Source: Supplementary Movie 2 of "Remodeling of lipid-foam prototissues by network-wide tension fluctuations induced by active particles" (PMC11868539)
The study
The authors build a synthetic, cell-free tissue mimic, a "lipid foam" of many water-filled compartments bounded by lipid (DOPC) bilayers and immersed in water. It is made by producing water-in-oil droplets on a microfluidic chip and centrifuging them through an oil-water interface. They study its structure and mechanics and, in other experiments, put swimming bacteria inside the compartments.

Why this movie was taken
It belongs to the mechanical tests of the foam, in the part of the paper before bacteria are introduced. A glass capillary (pipette), moved by the experimenter, mechanically loads a piece of prototissue, on a larger scale than in the paper's single-compartment suction tests. The view is a single greyscale transmitted-light panel with no fluorescent marker; the exact contrast mode is not stated for this movie. Each rounded or polygonal unit is one compartment, typically 20-50 µm across. The foam may be more than one layer thick. There is no printed clock or scale bar in the frames supplied, and the frame interval is not given.

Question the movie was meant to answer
How do the prototissue and its individual compartments respond to mechanical loading by a glass capillary?

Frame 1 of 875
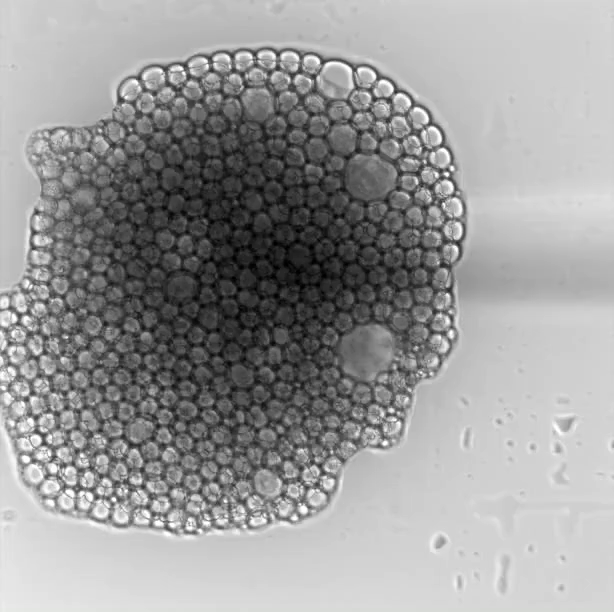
The prototissue is a cell-free foam: water-filled compartments share DOPC bilayers with their neighbours, and a lipid boundary separates the whole piece from the surrounding water. It has no cytoskeleton, junction proteins or metabolism, so any mechanical response must come from its membranes, its enclosed water and whatever oil is left from assembly, probably held where compartments meet. Water barely compresses, and in other work lipid bilayers stretch only a few percent in area before rupturing. A loaded compartment should therefore change shape at nearly constant volume, while the tissue can also yield if neighbours slide and swap places, or if membranes break. The capillary will test which of these happens, and whether the shape recovers.

For now the foam is intact and shows no clear sign of load. Its compartments are mostly rounded to weakly polygonal, with no consistent stretch direction, and the outer row bulges outward in a continuous scalloped margin. Most are similar in size, as expected from chip-made droplets; the few much larger ones probably arose by fusion during assembly. Overlapping outlines suggest several layers. The blurred band beside the tissue is probably the out-of-focus capillary, whose shadow, together with tissue thickness, could explain the dark centre; contact cannot be judged yet.

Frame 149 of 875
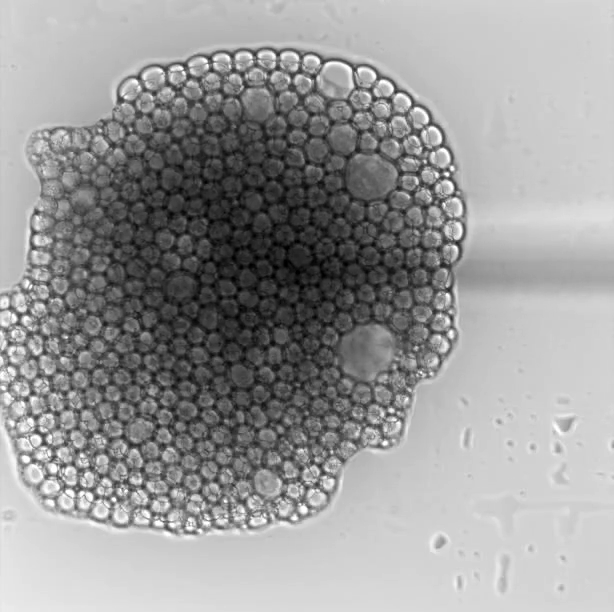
The foam is still mechanically at rest, so this interval serves as an unloaded baseline. Its compartments keep the same neighbours, shapes and positions: the scalloped outer row, the notch in the margin facing the capillary and the large compartments are all unchanged, with no visible fusion or rupture. Compartments this big are far too large for thermal motion to shuffle, so neighbour exchange would need an outside force. The lack of visible coarsening also suggests that the shared bilayers are stable and pass little net water between compartments over this time, although the frame interval is unknown.

What changes is the capillary, whose blurred band becomes narrower and better defined, probably because the experimenter is bringing it toward the tissue's focal plane. Its shadow seems to continue over the foam, so the glass probably lies above or below it. The tissue margin neither dents nor shifts where the two overlap, so there is no evidence yet of force reaching the compartments.

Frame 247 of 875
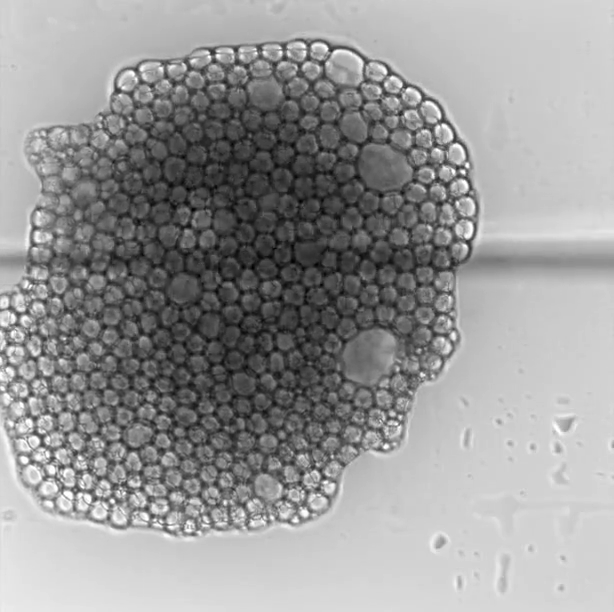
The foam has now taken up load: the capillary first extends across the whole piece while the tissue stays at rest, then comes into sharper focus as the foam abruptly spreads late in the interval. The glass is probably pressing from above and squeezing the layers toward the chamber floor. Nearly incompressible compartments must widen as they flatten, which would push the upper and capillary-facing margins outward. The dark centre also clears, consistent with thinning, although the capillary's sharper shadow contributes.

The strain is uneven. Near the upper margin, outer compartments flatten and sit wider apart but keep their row, while large compartments just inside shift outward and become oval. The lower and far margins barely move, perhaps because they adhere to the floor or bear less load. The step in the margin where the capillary crosses sharpens between these regions. The shared bilayers evidently transmit force, with no clear rupture or fusion; neighbour swaps in the overlapping interior cannot be excluded.

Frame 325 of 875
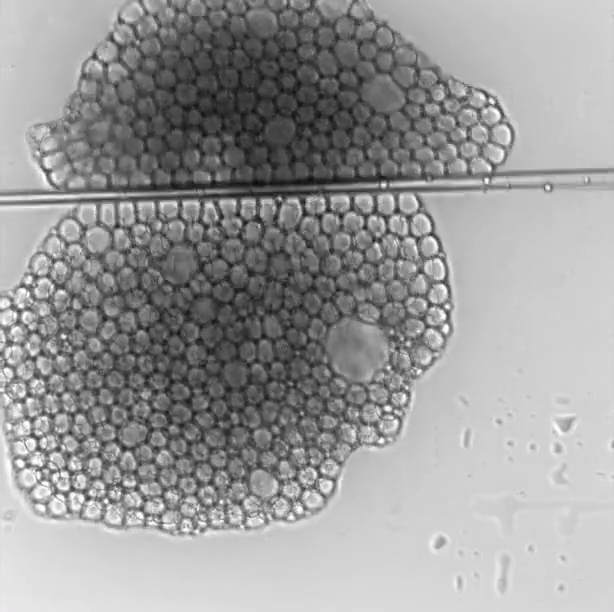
The foam first yields along a line as the capillary presses down into it, then stretches like a cohesive soft solid as the glass is drawn sideways. As the glass reaches the focal plane, the parting runs along it from the left margin to the right; compartments clear from its path and flattened rows line both sides. They were probably pushed aside, though some could have burst or remain underneath. While the capillary then pauses, the upper piece is not quite still. Its right margin creeps outward by about half a compartment width, and the last compartment of its cut row lifts off the glass and rounds up unaided, a first sign of elastic recovery and of limited adhesion to glass. A fast stroke toward the upper margin follows.

That stroke carries most of the upper part along almost as a block, except its side projection, which moves far less and is probably adhered. Behind the glass, compartments elongate along the pull and the margin necks inward. Displacement fades over several rows, and the far margin hardly moves, supporting floor anchorage. The shared bilayers evidently pass on tension as well as compression. The trailing row must stick to the glass or remain joined beneath it, so this is not yet clearly a cut. Whether its elongation is elastic needs unloading to show.

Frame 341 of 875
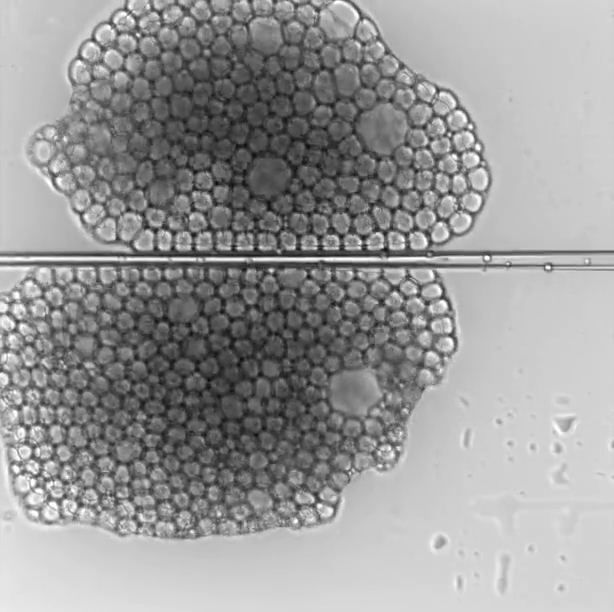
The load reverses: as the glass levels and sweeps back, the lower piece goes from tension into compression, while the upper piece is now drawn along behind it. The elongated compartments near the glass first become rounder. Then, in the fastest part of the stroke, leading rows flatten against the glass and the contact widens. The largest compartment changes from round to faceted and occupies less area in view, so at constant volume it probably bulges in depth; the darker interior fits such thickening.

Displacement falls from the glass to the large compartment and then to the nearly stationary far margin, again consistent with floor anchorage. Behind the glass, the upper piece lengthens, its margin necks inward and its left projection stays put. Recognisable large compartments keep their places and no rupture is clear. Shape change is therefore at least partly reversible, although the glass drives it, so this is not free elastic recoil. Adhesion to the glass or continuity beneath it remains unresolved.

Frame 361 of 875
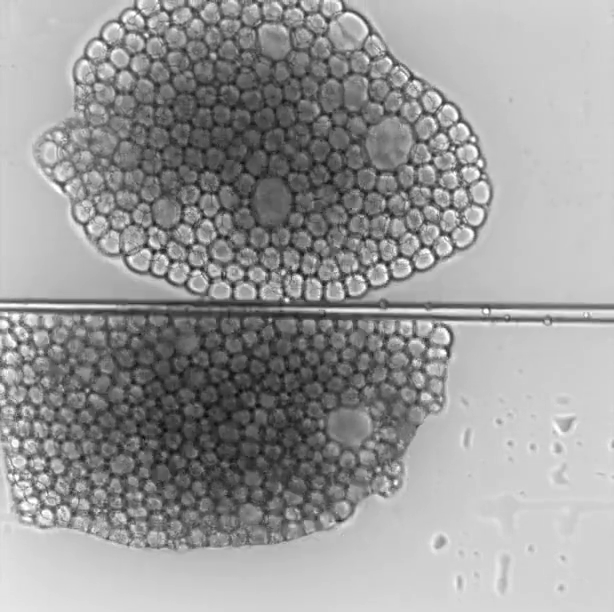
The foam first holds its shape while the glass pauses, with no visible creep or rearrangement. In the fast stroke that follows, the lower piece is compressed further and the upper piece is stretched until it starts to peel off. The largest lower compartment moves with the glass but less far, becomes rounder and covers less area in view. The crowded, darker interior again suggests thickening at constant volume. The far margin now shifts and bulges outward too, so its anchorage is only partial.

The upper piece's large compartments become oval along the pull. Its trailing row frees itself from both ends, leaving contact only near the middle and an intact, convex scalloped margin. This favours two pieces already separated at least along the freed ends, with adhesion to the glass supplying much of the pull; a central bridge beneath it remains possible. Because the row peels without clear rupture, cohesion between compartments probably exceeds their grip on the glass.

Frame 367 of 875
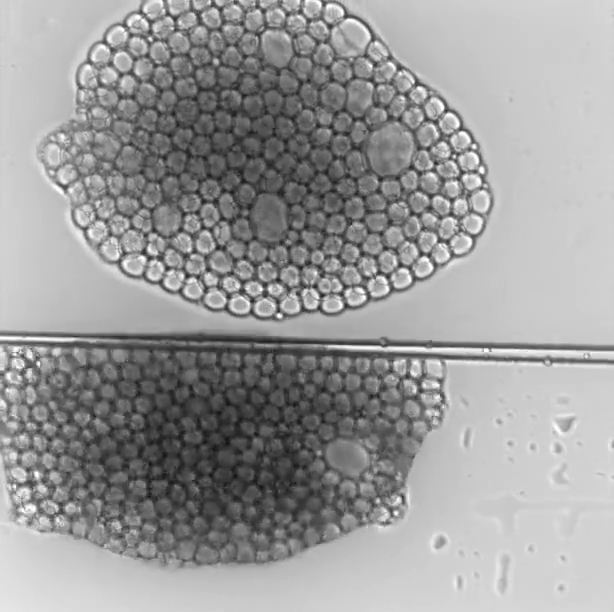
The upper piece now breaks free of the glass completely, which resolves the earlier doubt: no bridge of tissue remains, so the foam has been divided in two. Contact shrinks while the last attached compartments are drawn out along the pull, then they let go. Once free, these same compartments round up without any push from the glass, the clearest evidence so far of elastic recovery, probably driven by membrane tension minimising area at fixed volume. Their row stays continuous and no rupture is clear, supporting stronger cohesion within the foam than adhesion to glass. The piece as a whole remains extended toward the glass, however, and its central large compartment stays oval, so recovery is local or incomplete so far.

The lower piece is compressed further. Its leading compartments press flat against the glass, its largest one flattens across the push, and the middle of the far margin moves roughly half as far as the glass while its left corner barely shifts. Anchorage is probably slipping unevenly.

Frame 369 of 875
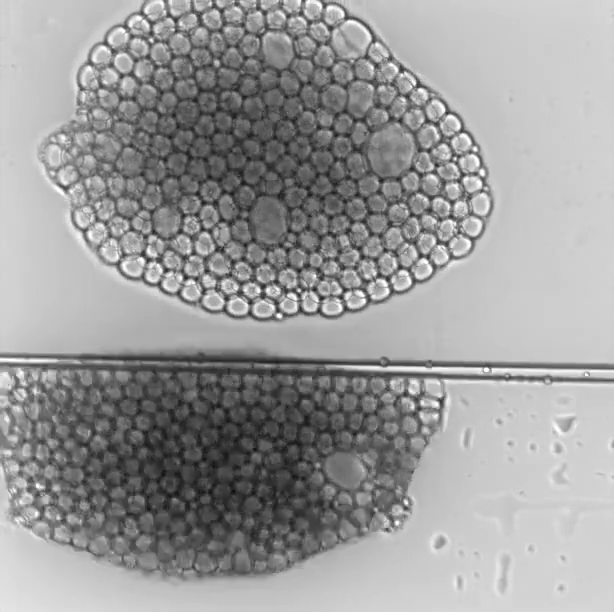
The lower piece now takes the whole load, and it responds by thickening and sliding unevenly. Its leading row stays pressed flat against the glass, and the stacked compartments at its free side edge flatten further. The largest compartment moves about two-thirds as far as the glass and the middle of the far margin about half as far, while both far corners barely shift. Displacement is therefore still lost across the piece, as expected if the corners grip the floor. Blurred, dark material spreads behind the glass and along the far margin, probably because displaced compartments are piling up out of focus and some are beginning to overlap the capillary; a shadow could contribute. No burst or fusion is clear, but neighbour swaps in the dark interior cannot be ruled out.

The upper piece does not spring back as the gap widens. Its front edge creeps toward the retreating glass at most slightly, perhaps with the water drawn behind it, and its central large compartment stays oval. Its overall stretch is thus at best slowly recovered, and may be held by floor adhesion or rearranged compartments.

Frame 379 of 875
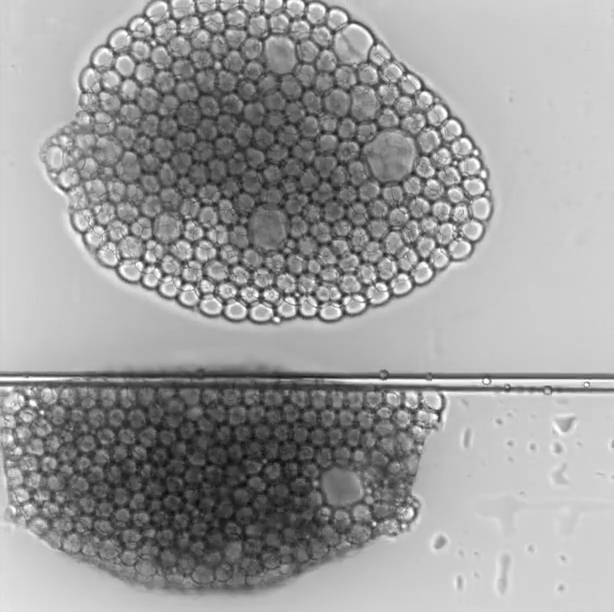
The upper piece now shows slow recovery that the last note could not detect. Its central large compartment becomes less oval, and the interior drifts toward the cut edge farther than the edge itself advances, so the stretch there relaxes from behind rather than by the front springing back. The left projection stays anchored. Membrane tension probably rounds the compartments, while floor grip and the viscous drag of sliding bilayers slow them; this recovery is far slower than the edge's quick rounding at detachment.

The lower piece is pushed further as the glass levels, slows and nearly stops. Its largest compartment and the middle of the far margin now move about as far as the glass, while both far corners barely shift. The centre therefore slides almost as a block and bows outward between pinned corners, with a blurred rim suggesting overhanging upper layers. As loading slows, the largest compartment becomes rounder but faceted, probably through local stress redistribution. No burst or fusion is clear.

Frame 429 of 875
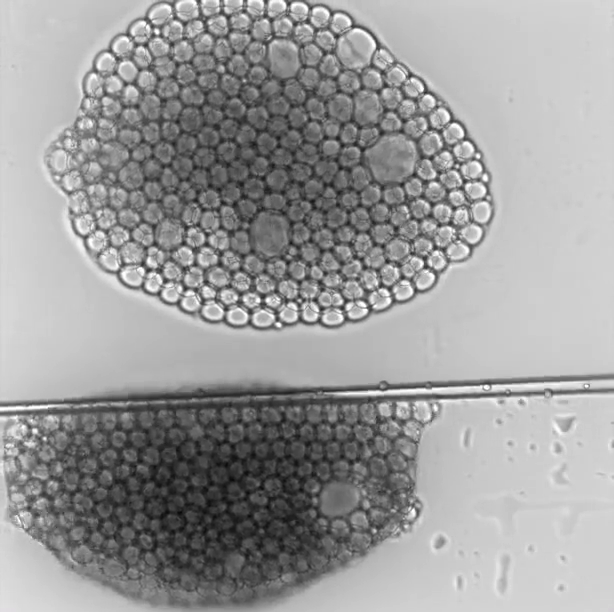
The lower piece creeps forward almost as a block, then nearly holds its shape as the glass comes to rest, and only the late tilt loads it unevenly. During the creep, the largest compartment and the middle of the far margin again advance about as far as the glass, so little further compression is needed there. At the start, a compartment at the free side edge vanishes within a few frames, leaving a small bright remnant, and the corner compartment beside it expands into the space; this is probably a rupture, though displacement out of the plane is possible. As the glass swings, it drives further into the left flank, whose compartments shift with it, and the far left corner slips while the right corner stays put. Floor grip is probably failing locally. A wider blurred rim along the far margin suggests that more of the upper layers overhang.

The upper piece, free of the glass, goes on remodelling. It drifts slightly toward the glass and its central large compartment stays oval, but single small groups of compartments rearrange abruptly, one near the cut edge and one near the outer margin, where a compartment appears among its neighbours within a few frames. Stored strain is thus probably relaxed in discrete local steps as well as by slow drift. The left projection moves slightly too, so its anchorage is partial.

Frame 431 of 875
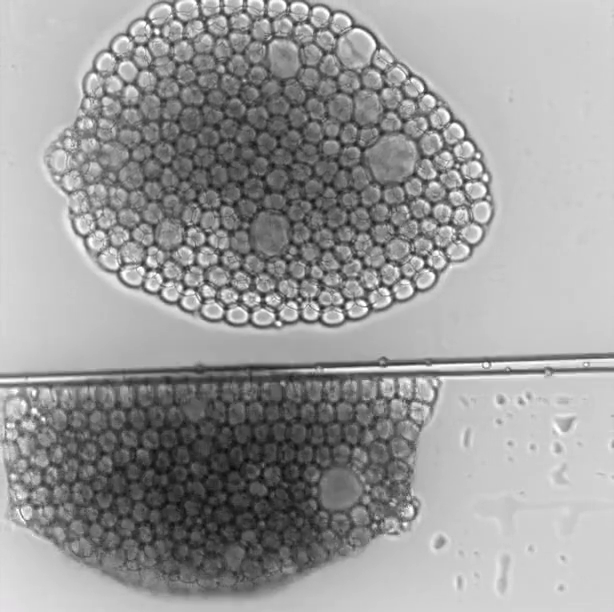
The load on the lower piece reverses: as the glass sweeps back toward the upper piece, compression gives way to tension. The leading compartments stay attached to the glass and elongate along the pull into a column-like row, while the free side edge becomes concave just behind them. Displacement fades with depth: the largest compartment and the middle of the far margin each follow by somewhat under half the glass's travel, and the far right corner barely moves. Adhesion to glass and shared bilayers therefore pass on tension, probably against residual floor grip.

The largest compartment swells in view and becomes rounder, as expected if it bulges less in depth at constant volume. Most of the blurred material behind the glass also disappears, favouring reversible overhang over permanent piling, although a changed shadow could contribute. The far margin's bulge partly withdraws. No burst or fusion is clear, but swaps in the dark interior cannot be excluded.

The upper piece barely changes, so water moved by the approaching glass exerts little visible force on it.

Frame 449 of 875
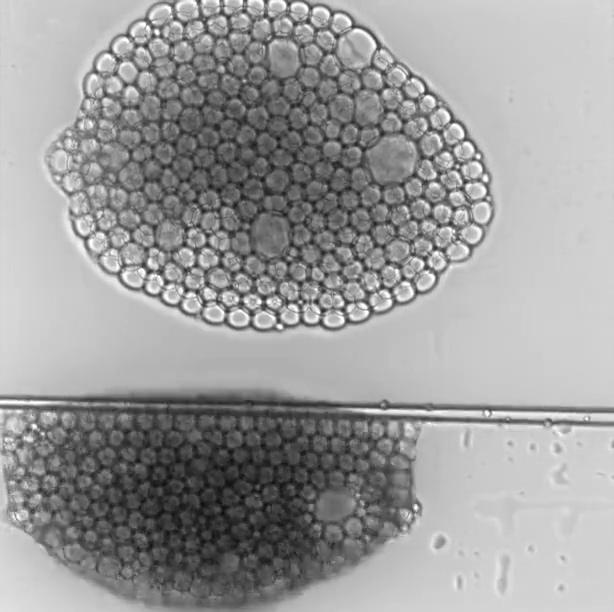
The lower piece goes through another load cycle. The glass first pulls it slightly farther, drawing the leading compartments out and carrying the largest one along, then pivots and pushes back, fastest at the end. The column-like row stays attached and long through the early return and shortens only in the late push, so the stored stretch is unloaded before compression builds. The largest compartment then flattens across the push and covers less area in view, again consistent with bulging in depth at constant volume. It travels roughly half as far as the glass; the far margin bows outward again, while the right corner barely moves.

The blurred material reappears behind the glass as the push builds. This supports elastic overhang of the upper layers, although shadow may add to it. The free side loses its concavity, and compartments there crowd together. No burst or fusion is clear.

The upper piece's near edge creeps slightly after the retreating glass, probably drawn by water, without visible neighbour changes.

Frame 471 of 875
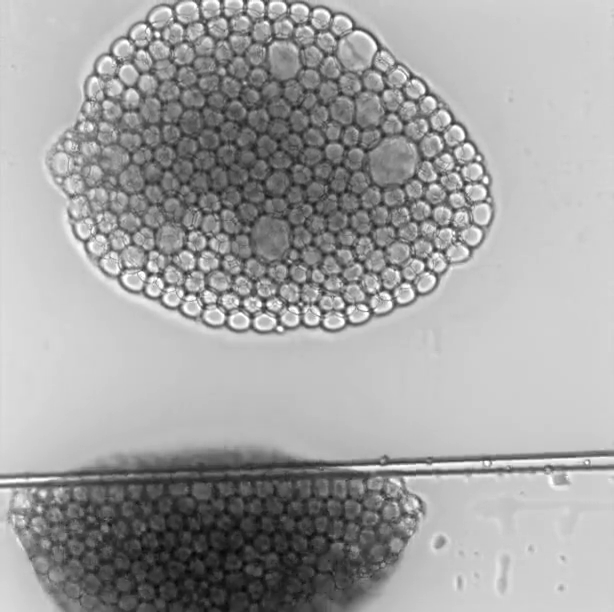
The lower piece is pushed much farther until its largest compartment collapses. In the fast early push, the centre slides as a block: this compartment advances about as far as the glass, while the right corner holds and the side edge between corner and glass shortens sharply. Loose specks on the floor beside the tissue are swept along by the glass, so it runs at floor level there, consistent with a division through the full depth.

The largest compartment shrinks in view but stays sharply outlined into the pause. Then, with the glass almost still, its outline blurs and disappears within about four frames. Its neighbours cave in from both flanks, and the row on its glass-facing side moves inward faster than the glass. Sudden loss of area with collapse into the space strongly suggests rupture; escape out of the focal plane cannot be fully excluded, and where its water went is not visible. The delay suggests that sustained load, rather than the fast stroke, set off the failure. Meanwhile a second large compartment, until now one row behind the glass, is squeezed into the leading row.

The blurred overhang behind the glass grows, then persists through the pause, as expected if upper layers ride over the capillary without flowing back. The upper piece's interior drifts slightly toward its cut edge, consistent with continuing slow relaxation.

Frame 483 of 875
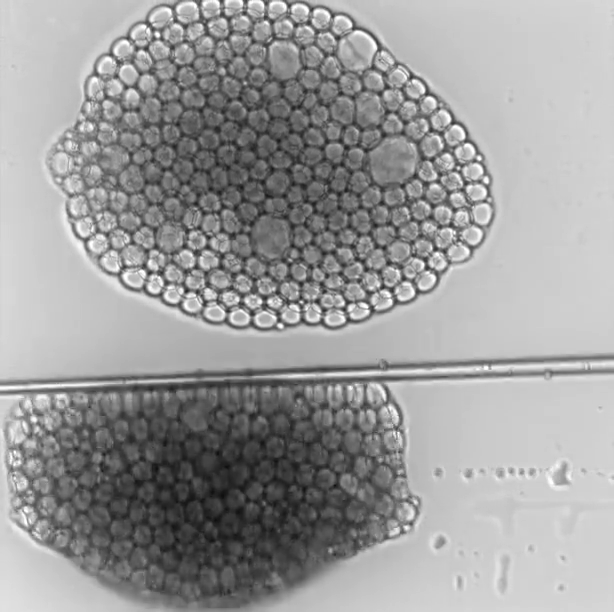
The load reverses again, and the lower piece goes from compression into tension as the glass sweeps steadily back. The leading compartments draw out into columns that stay attached to the glass, so their adhesion survived the hard push. The far margin's centre returns to view, but its right flank withdraws by less than half the glass's travel. The right corner barely moves, so the side edge between corner and glass lengthens again and curves inward just above it. The earlier sliding and crowding are therefore at least partly reversible, although the glass drives the return.

The blurred overhang follows the glass more slowly until the glass overtakes it. Its persistence during the pause thus probably reflected held load rather than permanent piling. The large compartment that had been squeezed into the leading row drops back behind the columns and re-expands in view; it lies where a large compartment has been since before the cut, so its change of place and size is reversible. The collapsed largest compartment lay nearer the right flank and does not reappear there as the load comes off, which supports rupture over burial.

The upper piece keeps its neighbours and shape, with its near edge retreating at most slightly.

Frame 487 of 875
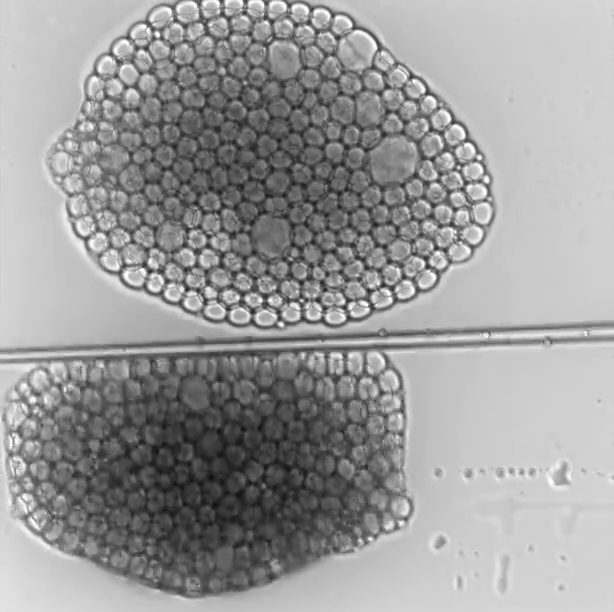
The lower piece is stretched further as the glass makes one fast step toward the upper piece and then slows. The leading compartments stay attached as columns, and the large compartment behind them covers about three-quarters of the glass's travel. It also looks bigger and clearer, as expected if the piece thins while lengthening at constant volume.

The tension now reaches the far side. The far margin's centre withdraws by less than half the glass's travel, and its blurred rim gives way to a row of distinct, intact compartments. This further supports a reversible overhang of the upper layers that is drawn back into the plane. The right corner, which held through earlier strokes, is pulled slightly inward, and the concave side edge above it straightens. Its floor grip is probably slipping or peeling rather than failing at once. No rupture is clear, but neighbour swaps in the dark interior remain possible.

The upper piece keeps its neighbours and shape although only a narrow water gap now separates it from the glass, so contact has not resumed.

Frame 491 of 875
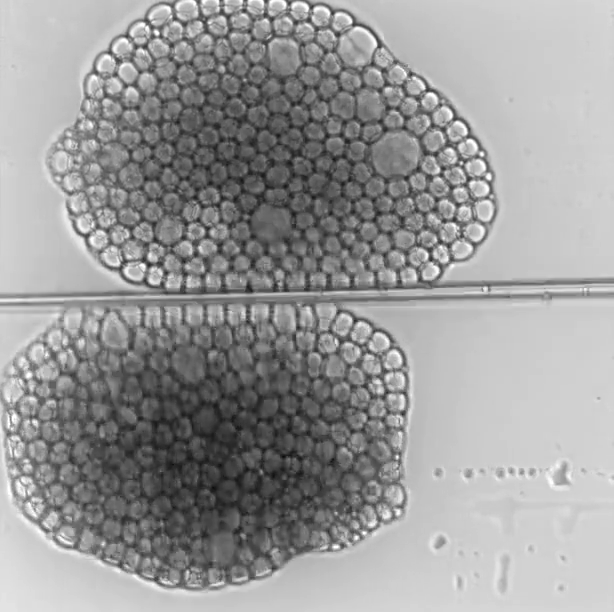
The capillary now loads both pieces at once, compressing the upper one while still pulling the lower one. It meets the upper piece in a fast first step, then advances more slowly as the contact widens. The upper piece's rounded cut edge flattens into a straight row. Its compartments become faceted and narrower side by side, probably because the shortened edge crowds them. The central large compartment moves about a quarter as far as the glass and loses its oval stretch, so compression cancels residual strain that slow relaxation had left. The far margin hardly shifts.

The lower piece's large compartment follows by only about half of the glass's travel, and the far margin much less, so the rows between it and the glass are stretched strongly. The right corner is drawn farther inward, supporting slipping floor grip. Contact retreats at both ends, where freed compartments round up in an intact scalloped row, again suggesting that cohesion exceeds adhesion to glass. A large compartment tapers toward the glass near the left end, probably drawn by residual adhesion. No rupture is clear.

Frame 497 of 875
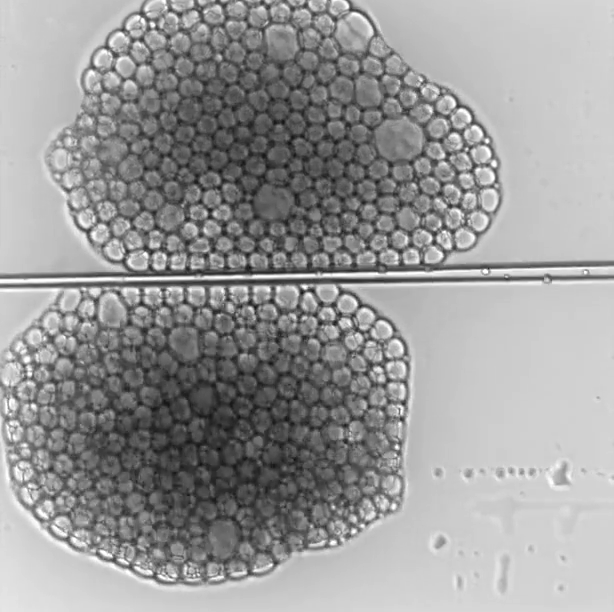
The upper piece changes from mainly compressing to mainly sliding. The glass makes a quick first step and then advances more slowly, and the central large compartment now travels about as far as the glass, compared with a quarter before. The far margin shifts too, so floor grip there has probably slipped. The left projection stays nearly fixed, and displacement grows from it toward the centre, so the left flank is sheared. The right flank bulges outward, deepening a concavity in the margin above it. The contact row stays continuous and its compartments look rounder, consistent with little further compression near the glass.

The lower piece still stretches under adhesive pull: its large compartment keeps pace with the glass, but the far margin covers only about a quarter of that distance. Its leading columns shorten and the tapered compartment rounds up, suggesting that local stretch at the glass relaxes as strain passes deeper, although the glass may hide part of the row. No rupture or fusion is clear in either piece.

